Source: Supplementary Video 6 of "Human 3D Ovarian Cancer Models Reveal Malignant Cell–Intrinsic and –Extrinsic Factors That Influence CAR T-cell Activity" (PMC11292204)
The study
The authors build human cell models of increasing complexity (monolayers, spheroids, collagen gels, a microfluidic chip) from ovarian cancer cells, omental fibroblasts and endothelial cells, and ask what affects CAR T-cell activity.

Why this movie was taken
It is part of the description of the chip. Human umbilical vein endothelial cells (HUVECs) in fibrin gel fill the central channel and form vessels over 7 days; a collagen gel with OvCAR3 cancer cells, fibroblasts and HUVECs sits in a central well. CAR T cells (made from healthy-donor T cells, carrying the ZsGreen tag) are added to the side-channel reservoirs at unequal volumes, giving a pressure difference across the device. Single panel: grey appears to be transmitted light; green is CAR T cells. Scale bar 20 µm. The images are described as real-time, but the frame interval, time after loading and which CAR was used are not stated. The exact position in the device is not labelled.

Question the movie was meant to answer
Where are the CAR T cells relative to the structures in the device, and do they move, and how?

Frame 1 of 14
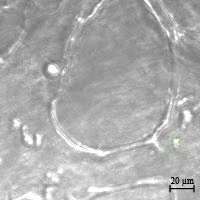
In this chip, endothelial cells (HUVECs) suspended in fibrin are expected to join, sprout and hollow out over a week into connected vessels. Unequal reservoir volumes then set up a pressure difference that can push medium, and any T cells suspended in it, through lumens open to the side channels. A CAR T cell could therefore be carried passively, stick to the endothelium and crawl, cross the wall, or migrate through gel; direction, speed and path should help separate these.

Here the endothelium appears already organised: thin, refractile borders, probably endothelial cells seen edge-on, curve around a rounded domain about 100 µm wide and join others at branch points. Transmitted light alone does not tell me which side of this border is lumen. The domain could be a wide vessel, but it could equally be an island of gel enclosed by vessels, as is common in such networks. Only one cell is clearly ZsGreen-positive, a compact CAR T cell roughly 6–8 µm across, just outside the border near a branch point. If the domain is gel, that cell may be inside a vessel. The unlabelled bright bodies nearby may be rounded or dying cells or debris. A single frame cannot show flow or migration.

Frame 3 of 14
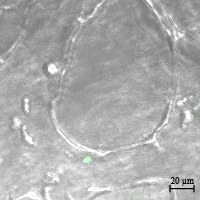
The CAR T cell is most likely being swept along by pressure-driven medium, which makes the space outside the rounded endothelial border the probable lumen and the domain an island of gel. The bright ZsGreen cell travels about 45 µm from near the branch point, then another 30 µm along the outside of the border, staying compact. A faint ZsGreen spot at its final position midway through has no cell body under it in transmitted light, so it is most likely frame blending and not a second cell.

Two unlabelled objects support flow. A small particle, if it is the same one throughout, runs just ahead of the CAR T cell and keeps its pace, covering about 43 then 26 µm; a particle cannot crawl, so the shared pace points to the medium. An elongated body further round the island shifts about 15 µm in each step, following the same sense around the border and turning as it goes. Neighbouring bodies stay put, so they are probably adherent or trapped. The different speeds could reflect lumen width or distance from the wall. T cells move at roughly 10 µm per minute even in lymph node, where they are fast (PMC4865483), so in real-time footage crawling seems unlikely, though without the frame interval I cannot calculate speed. Neither lasting arrest nor wall crossing is visible.

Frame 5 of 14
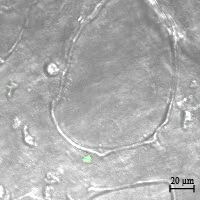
The CAR T cell has stopped while medium keeps moving ahead of it, so it is now held rather than carried. It keeps the same place just outside the island's border, with only flicker-sized shape changes. Flow has not failed: the small particle that had kept pace with it runs on by about 39 then 28 µm round the island, and the unlabelled elongated body on the same curve advances roughly 9 then 10 µm. This strengthens the reading of the surrounding space as lumen.

The CAR T cell is probably attached to something out of focus, perhaps endothelium above or below the focal plane, since a gap of about 2 µm separates it from the visible edge. It sits about 11 µm past an outward corner of the border, on its downstream side, so it has not simply run into that corner; slack flow behind the corner alone would not normally hold a cell so still. In other systems, selectins slow T cells and LFA-1 binding ICAM-1 arrests them, but mechanical trapping would look the same here. No crawling or wall crossing is visible.

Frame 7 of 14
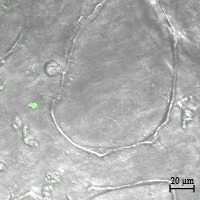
The CAR T cell is travelling again, so its arrest was reversible: whatever held it gave way while pressure-driven medium kept flowing. The place where it had been held is now empty, and the only ZsGreen-positive cell has moved about 37 µm and then 28 µm, curving round the island in the same sense as the earlier flow. These steps nearly match those of the small particle that ran round this stretch while the cell was held (39 and 28 µm), so the released cell moves at about the pace of suspended material. It passes between the border and two stationary unlabelled bodies, ending about 15 µm from the visible endothelium. Its compact shape shows no clear leading edge, and crawling has little support.

This weakens my earlier suggestion of firm adhesion: weak, short-lived bonds or a temporary snag are enough to explain the hold, but without the frame interval its real length is unknown. A different cell replacing the first remains possible. Further along, the small particle slows to about 11 then 3 µm while the CAR T cell is still moving fast behind it, so flow is probably uneven along the route. The unlabelled elongated body appears to be leaving the field, slowly, close to the same place. No wall crossing is visible.

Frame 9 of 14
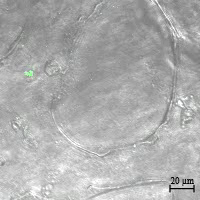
The CAR T cell is still travelling but more slowly, probably because it has entered a stretch where the medium itself is slow. It covers about 14 then 12 µm, against 37 and 28 µm before, now running alongside the island while its gap from the visible border widens to about 25 µm. It lies roughly midway between that border and the refractile edge opposite, which fits a lumen.

The small particle slowed in this same stretch earlier, from about 28 to 11 to 3 µm per step, while the CAR T cell upstream was still moving fast, and the elongated body also lost pace on nearing it. Slowing tied to the place, shared by unlike objects at different times, is better explained by vessel shape than by T-cell adhesion. The elongated body left past one side of the refractile edge opposite while the CAR T cell turns up the other, so the lumen probably widens and forks here. Brushing or rolling along an out-of-focus floor or roof, as selectin bonds allow in other systems, could still add drag. The cell stays compact, passing about 9 µm from a rounded unlabelled cell beside the border, without visible contact.

The border's fading here is probably a focus shift, since nearby stationary cells blur in place too; it is not evidence that endothelium opened. No wall crossing is visible.

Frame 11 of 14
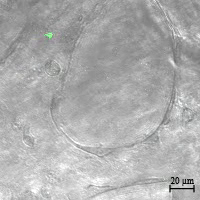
The CAR T cell is still being carried through the probable lumen and has picked up some speed, so the earlier slowing was not the start of arrest. It moves about 20 then 16 µm, against 14 and 12 µm before, and its path bends to run parallel to the island's border and the refractile wall opposite, staying roughly midway. Following the vessel's axis fits passive transport. The speed change could come from vessel shape, uneven flow or less drag from an out-of-focus wall. Its small outline changes show no persistent leading edge.

A second, smaller ZsGreen signal appears briefly on a rounded body beyond the island's far side. It lies at a different branch point, about 80 µm from the one where the first cell was first seen, and is gone by this frame. It is probably another CAR T cell passing through the plane or field, but its direction is unknown.

The endothelial border is sharp again beside the stationary rounded cell, supporting a focus shift rather than a gap. The CAR T cell remains more than 20 µm from it, with no crossing visible.

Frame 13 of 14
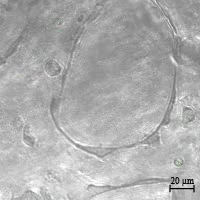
The CAR T cell keeps heading along the vessel axis but has slowed sharply, and a second ZsGreen-positive cell now occupies the upstream part of the same probable lumen. The first cell advances only about 7 µm in each step, against 20 and 16 µm before, still roughly midway between the island's border and the opposite wall. Slower local flow, or drag from endothelium above or below the focal plane, could explain this; it has not arrested.

The second cell is compact and round, about 7 µm across, and lies between the island and the neighbouring endothelial edge, separated from both, which fits suspension in the lumen. It may be the brief signal seen earlier at the other branch point, about 90 µm away, but it is distinct in only one frame, so neither that link nor its motion is known.

ZsGreen is dim and patchy in both cells, more likely from imaging or video blending than loss of the tag. The rounded unlabelled cell stays put. Neither CAR T cell is seen crossing endothelium.

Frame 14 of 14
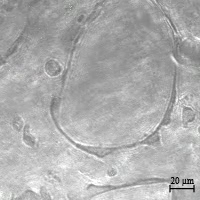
Flow is now probably carrying a second CAR T cell along the route the first one took, which supports pressure-driven transport through a shared lumen. A compact round cell moves about 54 µm between the island and the neighbouring endothelial edge, touching neither in view. The first CAR T cell and the small particle beside it covered about 45 and 43 µm in one step at the start of this stretch, so the route appears to carry suspended objects at a broadly similar pace whenever they arrive. ZsGreen is barely detectable in the second cell here, so I infer its identity from size, shape and path, and a different cell is possible.

The first CAR T cell, now only a dim ZsGreen patch, advances about 14 µm, up from 7, so it was not arresting. It travels where the visible walls lie roughly 40 µm apart, against about 25 µm around the second cell. A wider lumen would slow the medium, which may explain the difference, though depth and wall drag could contribute.

Another rounded body, unlabelled in view, is cut off at the field's upstream edge. The endothelial borders and resident cells hold their places, and no CAR T cell has been seen crossing a wall in this movie.

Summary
Endothelial cells (HUVECs) have formed a connected network here, and CAR T cells travel through what is probably its lumen. Unequal reservoir volumes should supply the driving pressure. Times are frame numbers, because the interval is unknown. In frame 1 a curved endothelial border surrounds an island about 100 µm wide, probably gel, with one compact ZsGreen-positive CAR T cell just outside it. By frame 3 that cell has moved about 75 µm along the border, at nearly the pace of a small unlabelled particle just ahead. It is held there through frame 5 while the particle runs on, then by frame 7 covers the same stretch in similar steps (37 and 28 µm, against 39 and 28 µm for the particle). It slows by frame 9, where the particle had also slowed, speeds up by frame 11, slows by frame 13 and advances again in frame 14. ZsGreen shows briefly at another branch point in frame 10. A second ZsGreen-positive cell appears upstream in frame 13, and a similar body moves along the first cell's route in frame 14. The endothelial borders and several resident cells hold their places. Changes in border contrast most likely reflect focus.

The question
The movie answers this partly. CAR T cells lie outside the island's endothelial border, probably within vessel lumens, and they move. One cell follows the curve of the channel, mostly away from visible walls, and a second probably enters the same route (frames 13–14). A pace and path shared with an inert-looking particle, large steps and compact shape favour passive transport by flow, interrupted by one hold (frames 3–5). In other work T cells crawling on activated HUVECs under flow at first head upstream (PMC6527389); here travel is with the flow. No crossing of endothelium or contact with an identified cancer cell is visible. Without the interval, depth or an endothelial marker, true speed and position inside a lumen remain unproven, and rolling on an unseen wall is not excluded.

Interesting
1. The first CAR T cell was held about 11 µm downstream of an angular part of the border, where a thickened endothelial cell body is clear by frame 14. Slack flow behind the bulge may favour short-lived adhesion, or something out of focus may have snagged the cell. I am confident of the hold, since the particle kept moving, and unsure of its cause. Blocking selectins or ICAM-1, with inert beads as controls, would test adhesion.

2. Unlabelled cells, including a round one about 14 µm wide, stay put beside the moving CAR T cells. They may be attached endothelial cells, dying cells or cells in another plane. Their immobility is clear; their identity and depth are not. CD31, CD45 and viability staining with confocal stacks would tell.

3. The CAR T cell, the particle and the elongated body all slowed in the same part of the lumen, at different times, probably where it widens and forks. Vessel shape may therefore set local speed and so contact time with endothelium. My confidence is moderate for place-dependent flow and low for its cause; timestamped bead tracking and dextran-filled lumens would test it.

